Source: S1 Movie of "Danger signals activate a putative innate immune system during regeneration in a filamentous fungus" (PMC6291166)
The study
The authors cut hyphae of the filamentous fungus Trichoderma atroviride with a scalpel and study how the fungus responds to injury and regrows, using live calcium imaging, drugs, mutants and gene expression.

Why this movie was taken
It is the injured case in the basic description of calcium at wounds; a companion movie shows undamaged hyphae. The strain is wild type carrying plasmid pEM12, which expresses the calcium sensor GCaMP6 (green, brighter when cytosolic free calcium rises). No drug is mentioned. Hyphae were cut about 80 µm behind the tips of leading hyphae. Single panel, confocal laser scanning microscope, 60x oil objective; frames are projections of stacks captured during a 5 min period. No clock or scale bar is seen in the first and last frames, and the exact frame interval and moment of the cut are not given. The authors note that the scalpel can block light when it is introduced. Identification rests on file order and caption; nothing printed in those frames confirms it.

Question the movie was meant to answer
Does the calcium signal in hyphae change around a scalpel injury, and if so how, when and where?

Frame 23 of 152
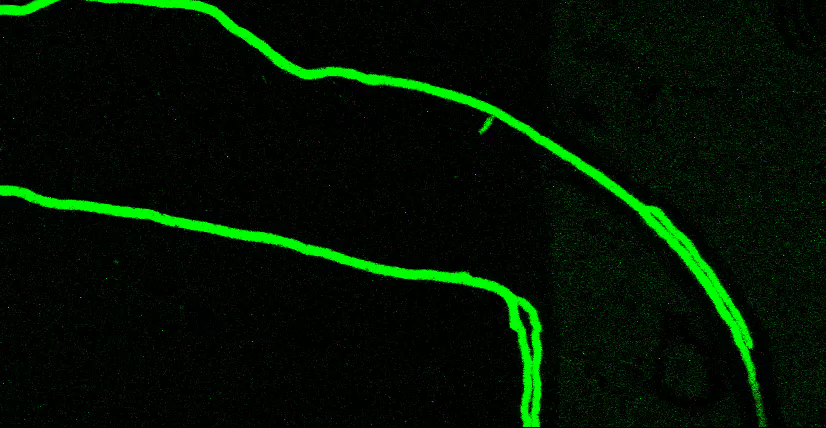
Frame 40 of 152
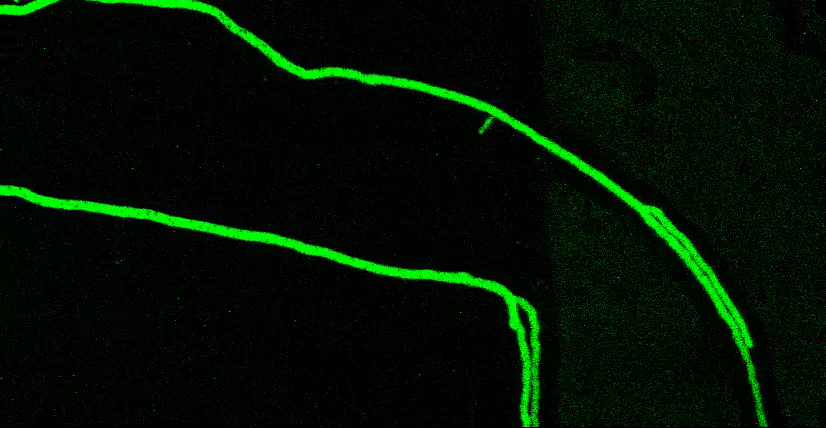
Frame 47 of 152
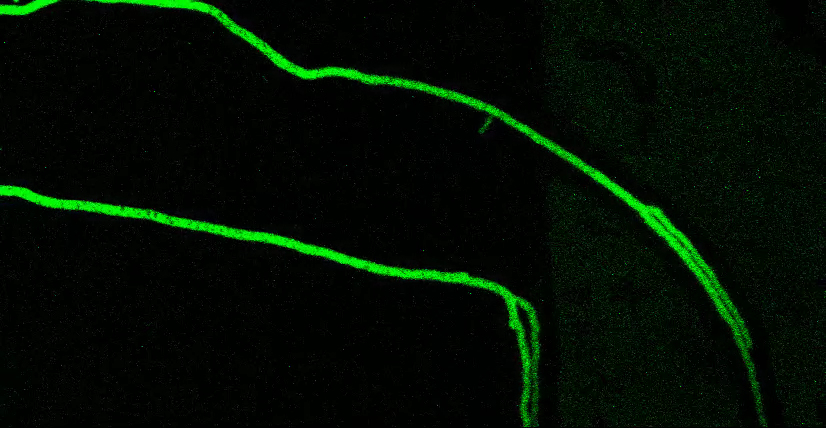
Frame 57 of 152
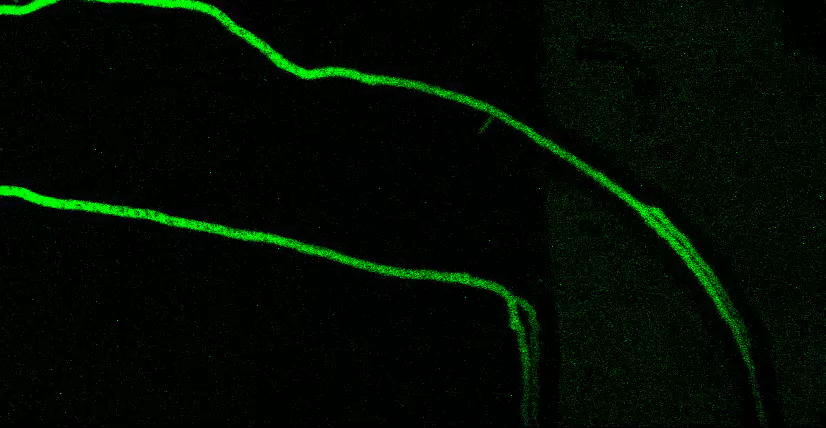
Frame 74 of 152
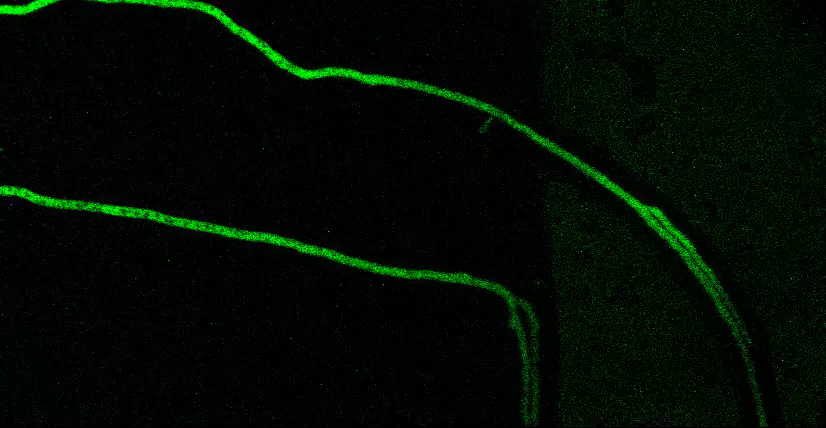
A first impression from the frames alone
Calcium rises along two whole hyphae within one frame and stays high, with no visible wave or severed end. Seen: by frame 23 both hyphae, their limbs and the side branch are at or near display saturation, and they hold there to about frame 41. The notes date the jump to within frame 22, as the hyphae are dragged aside, and no front is seen. Known: a diffusing or regenerative calcium wave from one wound should show a travelling edge at a slow enough pace. Inference: the trigger may be strain along the dragged wall and membrane, opening channels everywhere, rather than spread from the cut. Leakage or very fast electrical spread could do the same. The cut, the drag and the loss of light occur together here, so they cannot be separated.

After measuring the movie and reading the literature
Dragged fungal threads light up with calcium almost at once
In one movie of two fungal threads swept aside by a scalpel, calcium rose along nearly all of the visible length of both within one frame, but in one of four end branches the last stretch filled more slowly, behind a front that moved towards the tip.

What triggers the rise could not be tested: there is no movie of hyphae dragged without cutting, only one injured movie, and its brightness is saturated.

A wounded fungal hypha floods with calcium. The first reader saw both hyphae light up along their whole length within one frame, with no travelling edge and no cut end, and suggested strain from being dragged.

The sudden rise is real in 2 of 2 hyphae. Saturated pixels go from 43 to 10,535 in two frames. In frame 23, 95% of the upper and 100% of the lower traced length is within 80% of its plateau. The one undamaged movie shows nothing similar. Frame 22 was scanned top to bottom while the blade passed: a displaced limb is still dim above the blade shadow, and the lower limbs are saturated about 50 rows below it.

The claim of no front fails in 1 of 4 distal strands. The upper hypha's main strand was only partly bright near its tip in frame 22. A bright edge then moved tipwards at about 15.5 rows per frame to frame 25 or so, with unchanged width and position and flat background. The other three distal strands show none from frame 23 on. The upper hypha's left end was also already rising before the cut, which the first reader missed and which blurs arrival there.

To reach the left side from the blade border in time, a signal needs at least 590-820 px per frame, some 40-50 times the slow front. That excludes a wave of the slow kind for the fast phase, not a faster wave.

No cut end is in view in 0 of 2 hyphae, and branch lengths put the tips just outside the frame; whether they were cut elsewhere is unknown. Strain is neither shown nor excluded. A stretch whose length changed about 1% is at the ceiling, and the paper reports that apyrase abolishes the rise; both speak against strain alone. BAPTA also abolishes it, which fits any entry through the membrane. Pressure loss, electrical spread and distributed ATP release remain.

The paper already reports the immediate spike and shows a hypha bright to its tip at 2 s. The nearest other paper, on cut Aspergillus nidulans, reports immediate calcium near the cut and hyphal signals near 4 um/s. What is left is finer timing in two Trichoderma hyphae and one strand with a fast and a slow phase: a modest new case.

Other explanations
1. Strain along the dragged wall (first reader's view), about 25%. For: speed, no cut end in view, need for external calcium. Against: the upper kink-to-stub stretch keeps its length (193 to 191 px) yet is at the ceiling; stub-to-branch lengthens about 8%, the side branch about 5% by a straight-line estimate. The distal upper strand, far displaced, filled last. Apyrase before injury abolishes the rise (Fig 3A, image only), which direct strain gating does not predict. Transient stretch is unmeasured.
2. Cut outside the frame with pressure loss or fast electrical spread, about 30%. For: speed. Against: no pressure or electrical data, no cut end seen.
3. ATP from damaged cells (authors' model), about 25%. For: apyrase. Against one distant source: diffusion over 100 um or more takes many seconds (established physics); the eATP frame shown is at 03:40. Distributed release remains open.
4. A single conducted wave faster than 590-820 px/frame, about 15%; not excluded. At the measured front speed it is excluded for the fast phase.
5. Artefact (gain, focus, shadow), <5%: left background rises only about 1.9-fold and shadow lowers light. 
Percentages are judgement, and 1-4 may act together.

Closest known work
Nearest: PMC9991499 (opened). Cut Aspergillus nidulans mycelium: calcium 'immediately emerged throughout the mycelium near the cleavage site (<500 um)', maximum in <5 s, later waves 41 and 50 um/s; hyphal signals after laser irradiation 4 +/- 2 um/s; NaCl 4.9 +/- 1.8 um/s. Same: near-instant rise near a cut, slower hyphal conduction. Left as new: sub-frame timing in two single Trichoderma hyphae, and one strand with both a fast and a slow phase.
PMC6291166 (source, opened): same rise and whole-hypha brightness; spread not analysed in the passages read. 
PMC7617832 (opened): A. fumigatus waves 4.1 +/- 2.1 um/s, stimulus high external calcium. 
PMC4240048 (opened): Trichoderma injury, eATP and calcium in conidiation; no hyphal calcium imaging in passages read. 
PMC5656841 (abstract only): Woronin bodies plug septal pores rapidly on injury. 
No drag-without-cut fungal calcium imaging turned up in eight searches.

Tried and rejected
My first speed floor (1,100 px/frame, about 70 times the front) was too high: it used the same half-frame delay for both left edges. Recomputed per point it is 218-817 px/frame by place, strongest 585 (lower, x 5) and 817 (upper, x 150). Gain, focus or movement: width, centroid and background changes too small. Lifting blade shadow as cause of the front: right background flat (14.2 to 13.2, frames 23-32). Looking for the front in the other three distal strands: absent from frame 23 on; the upper side branch was also only partly bright in frame 22, and parts of the lower limbs read low there, which may be a small shift in strand position. Absolute speed: S2 gives 1.587 s/frame and about 4.6 px/um, S1 prints neither; if S1 is 1.6-2.0 s/frame and 1.7-3.9 px/um, the front is about 2-6 um/s (inference). Trace errors: the pre-cut upper trace has short spurs and the post-cut one a loop out of frame. Lower-hypha transients in frames 76-91 were too noisy for a speed.

